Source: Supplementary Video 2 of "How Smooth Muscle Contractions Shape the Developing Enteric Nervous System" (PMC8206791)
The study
The authors ask whether and how spontaneous contractions of the circular smooth muscle affect the developing enteric nervous system in chicken and mouse embryos. They use live imaging, immunostaining, mechanical modelling and organ culture.

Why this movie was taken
It is one of the live recordings of the nerve network in a moving gut. It shows an isolated duodenum from an E16 chicken embryo, with no drug treatment mentioned. Green is the vital dye 4-Di-2-Asp, which stains nerve fibres and possibly glia; here it shows the myenteric plexus, a mesh of ganglia (nodes) joined by inter-ganglionic fibres. The gut is held on a thin glass rod in its lumen, clear of the dish bottom, in DMEM at 37°C. It is imaged from below by spinning disk confocal without z-stacks, so tissue can move out of focus. Single panel, after an opening text card. The methods give 1 frame per second; the printed clock (min:sec) ends at 05:28. Scale bar 300 µm.

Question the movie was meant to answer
Does the nerve network change shape during spontaneous contractions of the gut, and if so, how and in which directions?

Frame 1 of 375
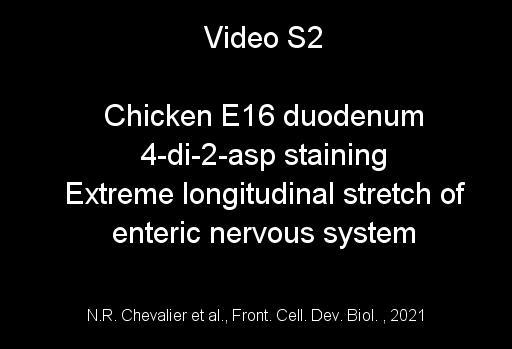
The myenteric plexus of the embryonic duodenum is a neural crest-derived mesh of neurons and glia gathered into ganglia and joined by inter-ganglionic fibres. It lies just outside the circular smooth muscle and beneath the thinner longitudinal muscle, so it is mechanically tied to tissue that shortens. Circular muscle cells run around the tube. When calcium rises and they contract, the ring narrows, and because wet tissue barely changes volume, the wall must thicken, lengthen along the gut axis, or both. Longitudinal muscle would instead shorten the wall along that axis. Work in other preparations indicates that the earliest embryonic gut contractions are myogenic, with interstitial cells of Cajal and neurons gaining influence later. At E16 all three could contribute, and this untreated recording cannot by itself separate them.

4-Di-2-Asp makes the plexus visible, so the spacing of its ganglia and the shape of its meshes can serve as a strain gauge: are they compressed around the circumference, stretched along the gut, or merely carried with the wall?

The state of the gut cannot yet be judged, because this frame is only the title card. Its "extreme longitudinal stretch" is the authors' conclusion, still to be checked against the resting network.

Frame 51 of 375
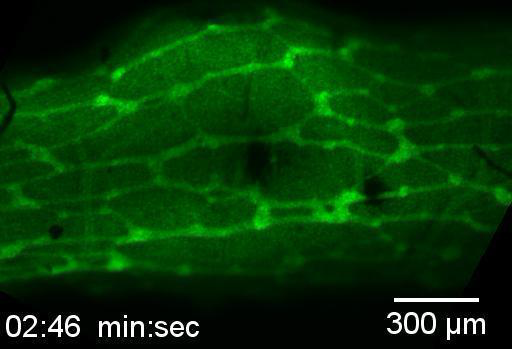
The duodenal plexus comes into view already under uneven mechanical conditions. Bright ganglia are joined by fibres that run mostly along the gut, with fewer cross-bridges around it. In the bulging middle segment the meshes are open, some roughly 480 µm long and 250 µm around the circumference. On the narrower side to the left they are flatter, near 100 µm across. Since the plexus is bound to the muscle, the simplest guess is that circular muscle in the bulge is relaxed while neighbouring rings hold more tone or are contracting. Fixed regional differences in mesh size, or wall distended over the rod, would look the same in a single frame.

The lengthwise bias of the meshes is not yet evidence of stretch, because it could be built into the network during growth. This is the first tissue frame, so it can only serve as a reference: a circular contraction should narrow these open meshes and, if the wall lengthens, move their ganglia apart along the axis.

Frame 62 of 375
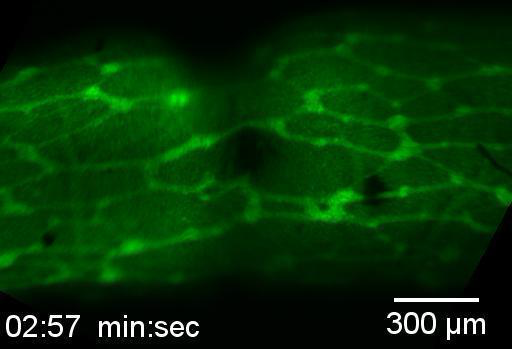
The circular muscle in the formerly bulging middle segment contracts abruptly. The plexus keeps almost the same geometry until 02:55, then a sharp waist cuts into the gut by 02:57, pulling the upper wall inward by at least 100-200 µm. Such fast, narrow constriction suggests that a short band of muscle cells fires together, probably through a calcium rise spreading across gap junctions, although calcium is not measured.

The plexus is dragged along, and the first lengthwise stretch appears on the waist's right flank. In 2 s the branch point at the edge of the waist is pulled about 30 µm toward it while the large ganglion to its right shifts about 20 µm away, so the span between them grows from about 395 to 450 µm. Both stay in focus, so tilt is an unlikely explanation. Fibres inside the waist dim or vanish, most likely because the inward-pulled wall leaves the focal plane. Ganglia on opposite flanks come slightly closer, but inward-folding fibres would look foreshortened even if they were lengthening.

Across-the-axis spacing in the segment to the left widens, perhaps because displaced luminal fluid distends it. That weakens a purely fixed difference in mesh size between regions.

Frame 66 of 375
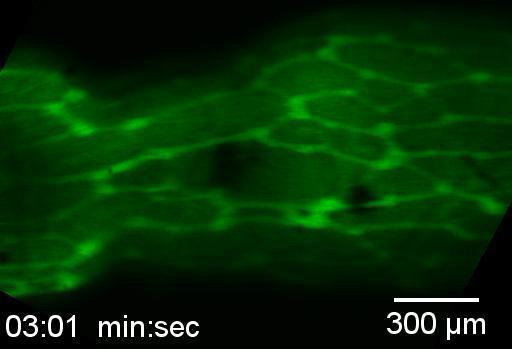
The contraction is now travelling: its narrowest point shifts leftward by roughly 370 µm in 4 s, about 90 µm/s, faster than the wall, which is pushed only about 150 µm the same way. Fresh rings of circular muscle are therefore probably being recruited in turn, as expected if depolarisation and calcium spread from cell to cell. Oral-anal direction is not marked, and the pacemaker cannot be identified.

The lengthwise stretch of the plexus now extends into the contracted zone itself. Fibres crossing it come back into view, straight and taut. The span from the branch point left of the waist to the one on its right grows from about 480 to 590 µm, while two neighbouring strands draw from about 250 to 190 µm apart across the axis. A rounded ganglion becomes a spindle along the gut. This fits wall squeezed circumferentially and extended axially, although some lengthening may be tilted fibres returning to the focal plane.

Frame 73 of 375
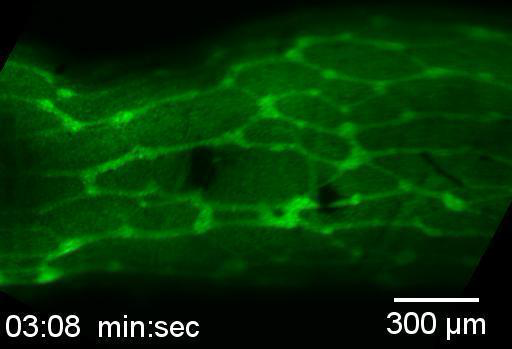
The circular muscle behind the wave appears to be relaxing, and the plexus is partly regaining its width. The wave itself first carries on by roughly 130 µm until 03:03, about half of which is tissue sliding the same way. It then stalls at the notch beside the left-hand ganglia, so residual tone probably persists there while the squeezed zone as a whole widens by roughly 80-100 µm.

Just behind the notch, the forked mesh opens from roughly 120 to 150 µm around the circumference, and its pointed end rounds off. The span from its branch point to the node on its right shortens from about 590 to 545 µm. Neighbouring ganglia farther right also draw about 10% closer along the axis, because the wall there slides left by about 130 µm but by only about 30-40 µm near the notch. That slide is quick for 2 s, slows, then resumes.

Shortening with widening looks like elastic recoil and supports real earlier stretch: fibres settling into focus should look longer, not shorter. Longitudinal muscle contraction could contribute, particularly on the right.

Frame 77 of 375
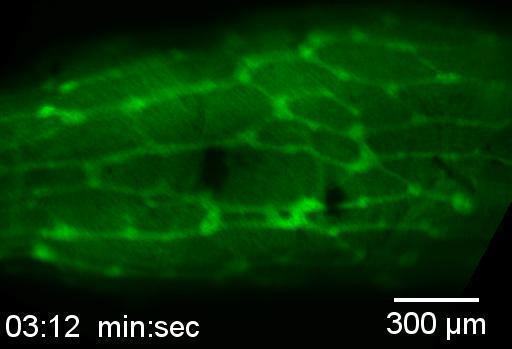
After its near-stall, the contraction moves on: the ring at the former notch relaxes while circular muscle farther left tightens. Little changes for 2 s, then within the last 2 s the notch opens and the gut tapers toward the left edge of the field, where ganglia on opposite sides draw about 100 µm closer (600 to 500 µm). Because both sides move inward, rotation alone is unlikely. Either the wave advanced at least 250 µm or new rings fired ahead of it; the narrowest point is now probably outside the field.

Behind it, two strands spread from about 120 to 160 µm apart circumferentially, but the wall also slides back rightward and the branch-point-to-ganglion span regrows from about 545 to 575 µm. Widening together with lengthening does not fit recoil from a circular squeeze alone. Relaxing longitudinal muscle, pull from the new contraction, or unfolding of tilted wall could explain it, so the earlier recoil reading is less secure.

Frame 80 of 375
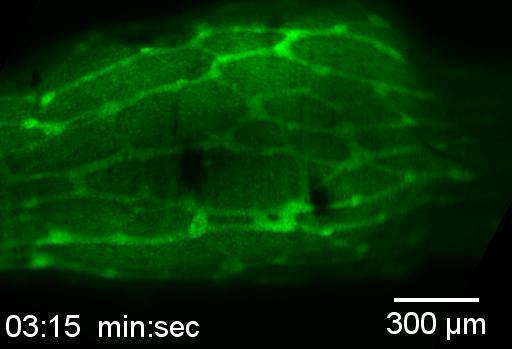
A second contraction seems to begin on the right, about 16-17 s after the first waist appeared. Within 1-2 s the gut tapers there and its fibres fade as the wall leaves focus, while two right-hand ganglia draw from about 245 to 200 µm apart across the axis. One interval does not establish a rhythm, and movement of the gut could add to the fading.

The plexus responds unevenly. Just beside the taper, neighbouring ganglia spread by about 10-20% along the gut (one pair from about 270 to 330 µm), consistent with axial extension as the wall is squeezed. Farther left, the span that had regrown behind the first wave shortens by about 5%, from roughly 565 to 535 µm, probably because displaced wall compresses tissue against the still-narrow left end.

The middle segment widens slightly. However, its upper side slides left about 90 µm, its lower side only about 40 µm, and new fibres enter along the upper margin, so bending or twisting contributes too. The slide is slowing by 03:15 but has not stopped: the upper side still moves about 20 µm in the last second.

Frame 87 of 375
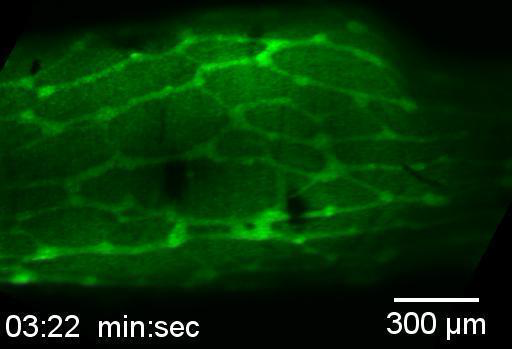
The circular muscle at the left end appears to relax, and the plexus there regains width as it shortens. Ganglia on opposite sides separate from about 570 to 660 µm, mostly by 03:18 and levelling off around 03:20. Both sides move outward, so rolling of the tube is an unlikely cause. Along the upper strand, the left-hand ganglion and the bright junction draw about 8% closer (830 to 760 µm), half of it by 03:17; a lower pair shortens by about 5%. This coupling fits elastic recoil after a circumferential squeeze, although fluid pushed from the right or longitudinal muscle could contribute.

The right-hand constriction holds but does not visibly travel into the middle segment. Ganglia beside it respread slightly, from about 200 to 225 µm, with almost unchanged axial spacing, suggesting it is easing. The wall swings rightward until about 03:17, then back left, while the right end shifts sideways, so movement of the whole gut adds to local strain.

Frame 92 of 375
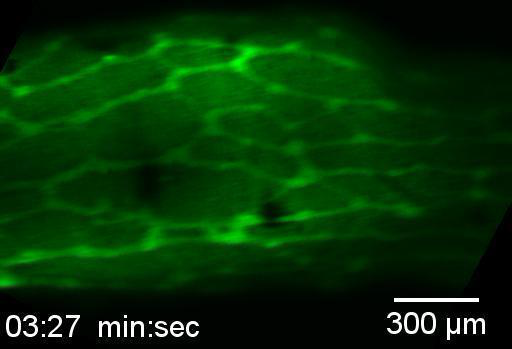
The duodenum stays mechanically quiet for about 3 s, then the plexus is carried leftward, mostly after 03:25 and fastest in the last second. Most ganglia move about 70-110 µm, roughly as a block. The left-hand ganglion and bright junction remain about 770 µm apart, and ganglia on opposite sides at the left end keep their spacing, so this is mainly transport rather than local stretch. The force probably comes from a contraction beyond the left end or a push from the right; movement on the rod is also possible.

Small deformations accompany the slide. A central branch point and its lower-right ganglion draw about 10% closer along the gut, while two far-right ganglia spread from about 330 to 370 µm across it. This hints that the right-hand constriction is easing, but the wall there also tilts and blurs, and the closer right-hand pair measured earlier barely widens. The second contraction still shows no travel into the middle segment.

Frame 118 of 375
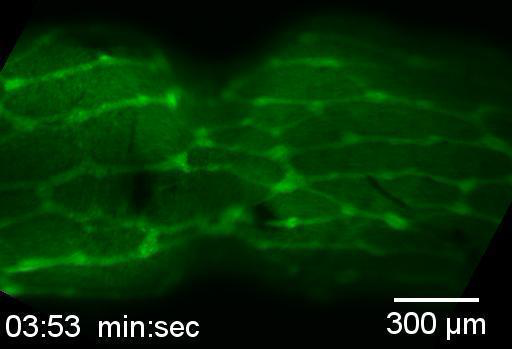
After the right-hand constriction relaxes, the duodenum rests and then fires again in its middle segment. By 03:31 the right-hand fibres are back in focus with open meshes, supporting the earlier hint of easing. Ganglia then drift only slightly until 03:51, which suggests low muscle activity and provides a useful resting reference: the span from the central branch point to the large ganglion on its right holds at about 415-420 µm from 03:38.

Within 2 s of 03:51 a band of circular muscle contracts from both sides, cutting gut width from roughly 950 to 650 µm. This is nearly a minute after the first waist, with the right-hand event between them, so the timing does not yet indicate a regular pacemaker.

In the waist, a branch point and the strand below it draw from about 125 to 90 µm apart, while the bright upper junction vanishes, probably pulled out of focus. Axial strain is mixed: the mesh there appears about 10% shorter, perhaps foreshortened by inward tilt, but a ganglion pair just to its right spreads by about 7%. The left segment widens by about 10%, consistent with displaced luminal fluid.

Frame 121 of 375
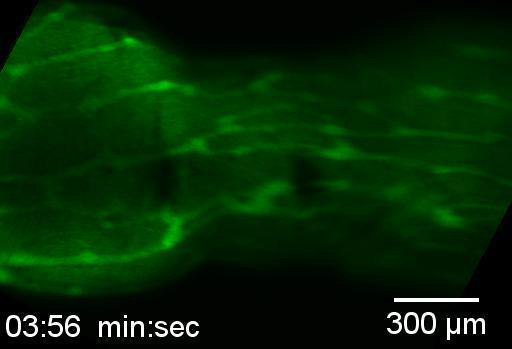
The circular contraction spreads rightward, opposite to the first wave, and gives strong evidence of lengthwise stretch. The notch becomes a long neck as muscle to its right joins in. Two-way spread is known from younger chick guts, up to E12, where it persists in tetrodotoxin (PMC8874353), and it fits cell-to-cell conduction. Nerves are reported to govern peristalsis by E16, however (PMC8874353), so a neural share here cannot be excluded.

Within the neck, the span from the central branch point to the large ganglion on its right grows steadily from about 375 to 505 µm in 3 s. At its right end, a ganglion pair narrows from about 115 to 70 µm across the axis, and its fibres become nearly parallel. Ganglia to the right move about 190 µm as a near-rigid block, those to the left only 55-80 µm, so the neck takes up the difference. The span is now about 20% longer than the 415-420 µm of the quiet period, so recovery from the foreshortening at the start of the squeeze explains only part of the gain. The left segment bulges slightly, consistent with displaced fluid.

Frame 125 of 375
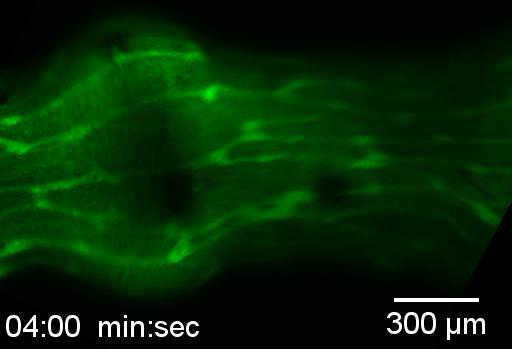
A second ring of circular muscle contracts at the left end while the neck stays tight, leaving the segment between them bulging. Left-end ganglia on opposite sides close from about 660 to 450 µm, mostly between 03:56 and 03:59. The upper side moves much farther than the lower, so tilt contributes, but both move inward. The relaxed gap suggests a separately initiated contraction or one arriving from beyond the field, rather than direct spread from the neck. Trapped luminal fluid probably sustains the bulge, whose centre darkens as the wall leaves focus.

The left-end mesh narrows from roughly 90 to 60 µm around the circumference. Its cross-bridge shifts left while the neck slides right, stretching the network across the bulge: bridge to branch point grows from about 540 to 630 µm after 03:57. Tension between the two rings could explain this, although changing wall curvature makes the strain uncertain. In the neck, the earlier lengthening is maintained at about 510-540 µm, so stretch lasts seconds rather than recoiling immediately.

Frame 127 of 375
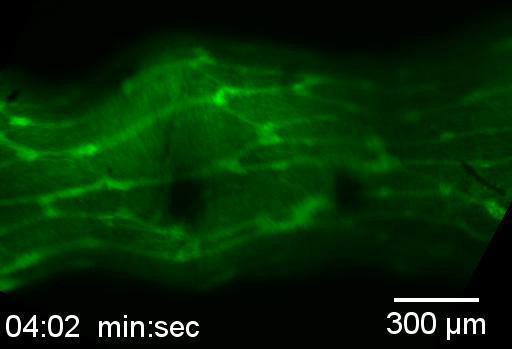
The ring at the left end now advances rightward into the bulge, so it behaves as a travelling contraction. That favours a wave arriving from beyond the field over an isolated local ring, though neither is proven. In 2 s the bulge's left flank collapses and its crest shifts roughly 180 µm, while the ganglia move only about 30-60 µm, so new circular muscle must be recruited. Behind it the left end reopens: ganglia on opposite sides separate from about 450 to 490 µm, suggesting relaxation.

In the newly squeezed wall, a ganglion and the strand below it close from about 150 to 115 µm around the circumference, yet its axial distance to the next node on its strand, the one just left of the bright upper junction, stays near 500 µm. Circumferential narrowing therefore occurs here without clear lengthening, perhaps because the wall thickens or tilts.

Ahead, the left part of the neck widens by about 10%, probably as muscle eases and fluid is pushed in, but its axial span holds near 540 µm.

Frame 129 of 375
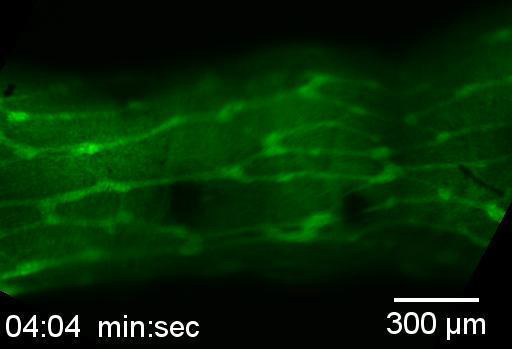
The left-hand contraction keeps travelling rightward and pushes into the neck, where the muscle now gives way. The bulge's crest shifts by very roughly 400 µm, mostly in the last second, while the node left of the bright upper junction moves only about 25-40 µm along the gut and 35-50 µm inward. Circular muscle is therefore probably recruited along the wall, with luminal fluid displaced ahead of it. In the newly squeezed wall, that node and a ganglion on the opposite side close from about 540 to 480 µm, while the left end reopens slightly.

Ahead, the plexus regains width: an upper ganglion and the strand below it separate from about 275 to 320 µm. Farther right, fibres return to focus and fan apart, leaving a short constriction as the remnant of the neck.

Lengthwise stretch does not increase clearly. The strand from left ganglion to node mainly straightens (about 510 µm end to end), and the neck span stays near 550 µm despite widening, so reopening does not bring immediate axial recoil; tension from the neighbouring contraction may hold it.

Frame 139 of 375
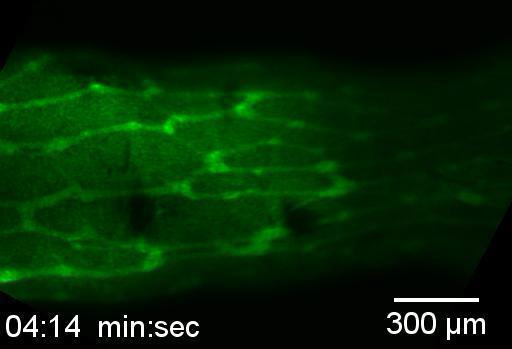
The circular contraction sweeps through the middle segment and apparently on to the right end, pushing a bulge ahead of it that probably contains luminal fluid. The middle's upper and lower ganglia close from about 490 to 400 µm by 04:07, then reopen to about 470 µm by 04:14. Meanwhile a right-hand pair spreads from about 265 to 335 µm by 04:09, then draws back below 285 µm as that end tapers and fades. A separate firing there, or wall lifting out of focus, could contribute.

Behind the wave, relaxation brings clear recoil: the left ganglion and the strand below it separate from about 125 to 170 µm, while several left-hand axial spans shorten by roughly 13-25%. The wall also slides left, opposite to the wave, about 80 µm at the left but 175 µm in the middle, as a shortening segment would require; longitudinal muscle could help. Axial recoil therefore does follow reopening on the left, but the former neck still measures about 550-565 µm, so its length is not explained by circular tone alone.

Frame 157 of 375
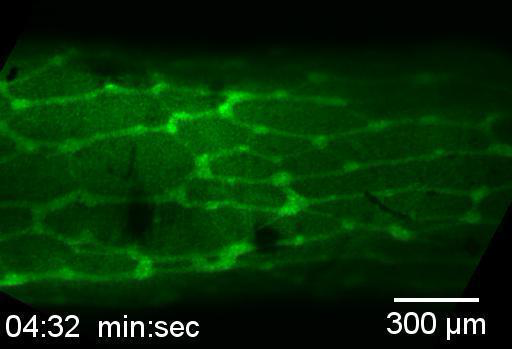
The circular muscle at the right end relaxes, and the plexus recoils from its lengthwise stretch. Fibres there return to focus as open meshes by about 04:23, with no new contraction visible afterwards. In the former neck, the span from branch point to large ganglion shortens from about 555 to 405 µm, while the upper junction and lower ganglion on opposite sides separate from about 480 to 530 µm. Both landmarks of the neck span remain in focus, so this is real reversal rather than tilt, and the span returns to about the 415-420 µm it had in the quiet period before stretching.

The recoil is fastest early, then decays over nearly 20 s, whereas the neck stretched in about 3 s. That suggests viscoelastic tissue or slowly fading muscle tone. The left wall slides right while the large ganglion moves about 160 µm left, so tissue converges on the middle. The lingering neck length was therefore probably held by pull from the right-hand contraction. Longitudinal muscle could still assist the shortening.

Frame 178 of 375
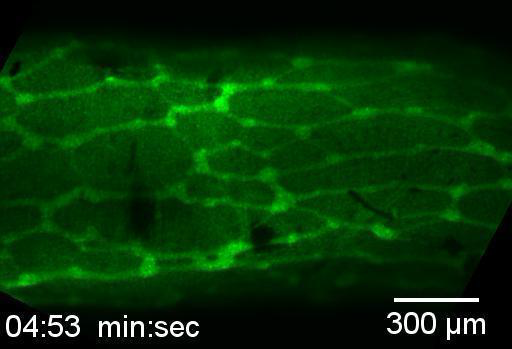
The duodenum finishes relaxing and then rests, as its circular muscle loses residual tone and the plexus settles into a shorter form that is wider on the right. No new waist or travelling bulge appears. Left-hand ganglia move about 20-30 µm right and right-hand ones roughly 40-70 µm left, so a long stretch of wall shortens by roughly 6-8%, mostly by 04:42, with little change afterwards. On the right, the same upper and lower strands move apart by about 9% across the axis, and the mesh between two of them opens by nearly 20%. The upper side moves outward while the lower barely shifts, so slight rolling may exaggerate the widening.

The former neck span shortens from about 405 to 355 µm, about 15% below the 415-420 µm it held during the quiet period before the contraction. Rest therefore has no single length: the wall was probably still under axial pull or tone then, from the neighbouring right-hand constriction for example, or longitudinal muscle is shortening it now. Slow passive recoil is probably the main cause of the change in this interval. The plexus's mainly lengthwise strands persist at rest, suggesting that this bias is built into the network and contractions exaggerate it.

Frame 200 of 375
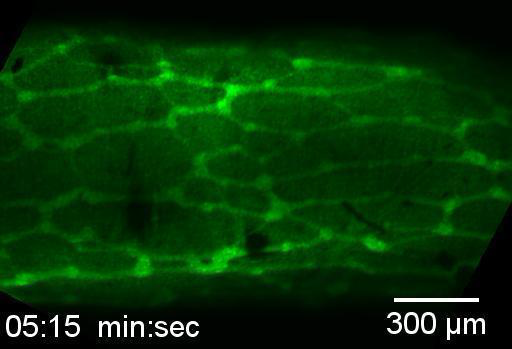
The duodenum stays near rest, then is moved sideways without a visible contraction in this segment. The movement begins gently, with right-hand ganglia about 15 µm nearer the lower margin by 05:08 and 25 µm by 05:11, and then speeds up until they end roughly 30-45 µm toward that margin and up to 35 µm left of their 04:53 positions. The left end moves much less. No waist, taper or travelling bulge accompanies this, and the wall had nearly finished recoiling.

The plexus shortens only about 2% along its length, and the former neck span stays near 350 µm, so this shorter form is held. The bright junction and large ganglion separate by about 5% across the axis. However, upper right-hand ganglia sharpen while meshes near the lower margin flatten slightly, and the upper-left and lower-left sides slide in opposite directions. Bending or rolling therefore explains much of the change; further relaxation or fluid displaced by a contraction outside the field could contribute.

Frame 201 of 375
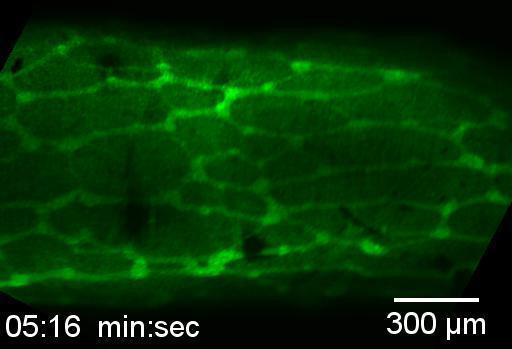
The duodenum is still being carried sideways, with no sign yet that the circular muscle in this segment is contracting. In one second, right-hand and central ganglia move about 10-15 µm toward the lower margin and roughly 5-10 µm left. Upper-left ganglia barely move, while those along the lower left slide about 10-15 µm left. This continues the earlier drift at about twice its pace over the preceding second.

The plexus itself hardly deforms: an upper ganglion and one near the lower margin keep their spacing across the gut, and long axial spans change by less than about 1%. No mesh clearly narrows or lengthens. The uneven displacement therefore fits bending or slight rolling of the tube better than local muscle shortening. A contraction beyond the field could be pulling this passive segment, and movement on the rod remains possible. Not every movement of the network, then, involves measurable stretch.

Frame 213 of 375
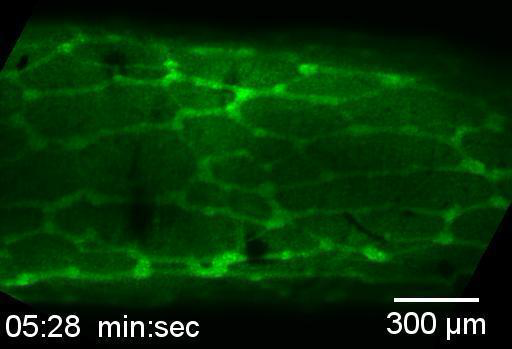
The duodenum stays relaxed, about a minute after its last visible local contraction, while its wall is still being shifted passively. Upper and right-hand ganglia first continue toward the lower margin, by up to about 20 µm, until roughly 05:20. The sideways movement then stops or partly reverses, and the network drifts slowly rightward. Left-hand ganglia end about 20-25 µm to the right and the bright junction about 40 µm, but right-hand ganglia only about 5-15 µm.

Tissue therefore gathers slightly on the right. The bright junction and an upper right-hand ganglion draw closer by roughly 5-8%, while an upper ganglion and one near the lower margin move only about 1% apart across the gut. Local shortening without narrowing is not what a circular squeeze would produce. Slow recoil or weak longitudinal muscle tone could cause it, but the right end also tilts and central fibres dim as the wall leaves focus, so bending probably contributes. The former neck span stays near 350 µm.

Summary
The myenteric plexus is mechanically coupled to the gut muscle, so it deforms as circular muscle rings tighten and relax. A waist forms abruptly in the middle segment by 02:57 and travels leftward at about 90 µm/s, much faster than the wall, so fresh muscle is probably recruited in turn. Spans beside and within it lengthen by roughly 15-25%. A right-hand contraction begins around 03:13-03:15 and eases by 03:31. After a quiet period, the middle segment contracts again just after 03:51 and forms a neck that spreads rightward. Within it, one plexus span, about 415-420 µm at rest beforehand, reaches 505 µm by 03:56. A second ring at the left end then traps a bulge, probably of luminal fluid, and sweeps rightward until about 04:14, with the span near 555 µm. As the right end relaxes, the span recoils to about 405 µm by 04:32 and 355 µm by 04:53. Thereafter the plexus rests and is mostly shifted passively until 05:28. The file then replays this sequence with the authors' labels on a relaxed and a contracted length. Muscle, calcium and neural activity are not recorded, so what triggers the contractions is unknown.

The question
Yes: the plexus changes shape, narrowing around the circumference and lengthening along the gut. Stretch already shows at frame 62 and is strongest from frame 118 to 139. The neck span at frame 139 is about a third longer than in the quiet period just before (frames 103-116) and over 50% longer than in the shorter rest afterwards (frames 178-213), so the size of the stretch depends on the chosen rest. The authors' own two length arrows differ by about 24%. Recoil by frames 157-178, with both landmarks in focus, supports real strain. Deformation is uneven: some narrowed regions barely lengthen (frame 127), and widening and lengthening do not always alternate. The movie answers direction clearly, but the amount and cause only partly. One focal plane cannot separate strain fully from tilt or rolling, longitudinal muscle could contribute, and this is one gut.

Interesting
1. Contractions travel both ways: leftward after 02:57, rightward after 03:53. Two-way waves are usual in chick jejunum and ileum up to E12 and persist in tetrodotoxin, but nerves are reported to govern peristalsis by E16 (PMC8874353). Conduction through muscle or interstitial cells of Cajal is therefore a guess here, while direction is fairly certain. Calcium imaging with and without tetrodotoxin, and with gap-junction block, could test it.

2. The neck span lengthens within seconds but recoils over about 20 s or more, stays long while its neighbourhood reopens, and finally settles about 15% below its length in the earlier quiet period. Viscoelastic tissue, fading tone, pull from neighbouring rings or longitudinal muscle could explain this. The asymmetry is fairly certain. Stretch-and-release tests on muscle-relaxed gut would separate passive from active causes.

3. The fibre strand along the neck span is only slightly bent at rest (path about 3% longer than its straight distance) and slightly straighter when stretched (about 1%), yet its visible path grows by about 30%. Unbending therefore supplies little of the stretch in this strand, so the nerve fibres themselves probably elongate or slide. I am only moderately sure, because tilt alters apparent shape. Three-dimensional tracing of single labelled fibres would tell these apart.

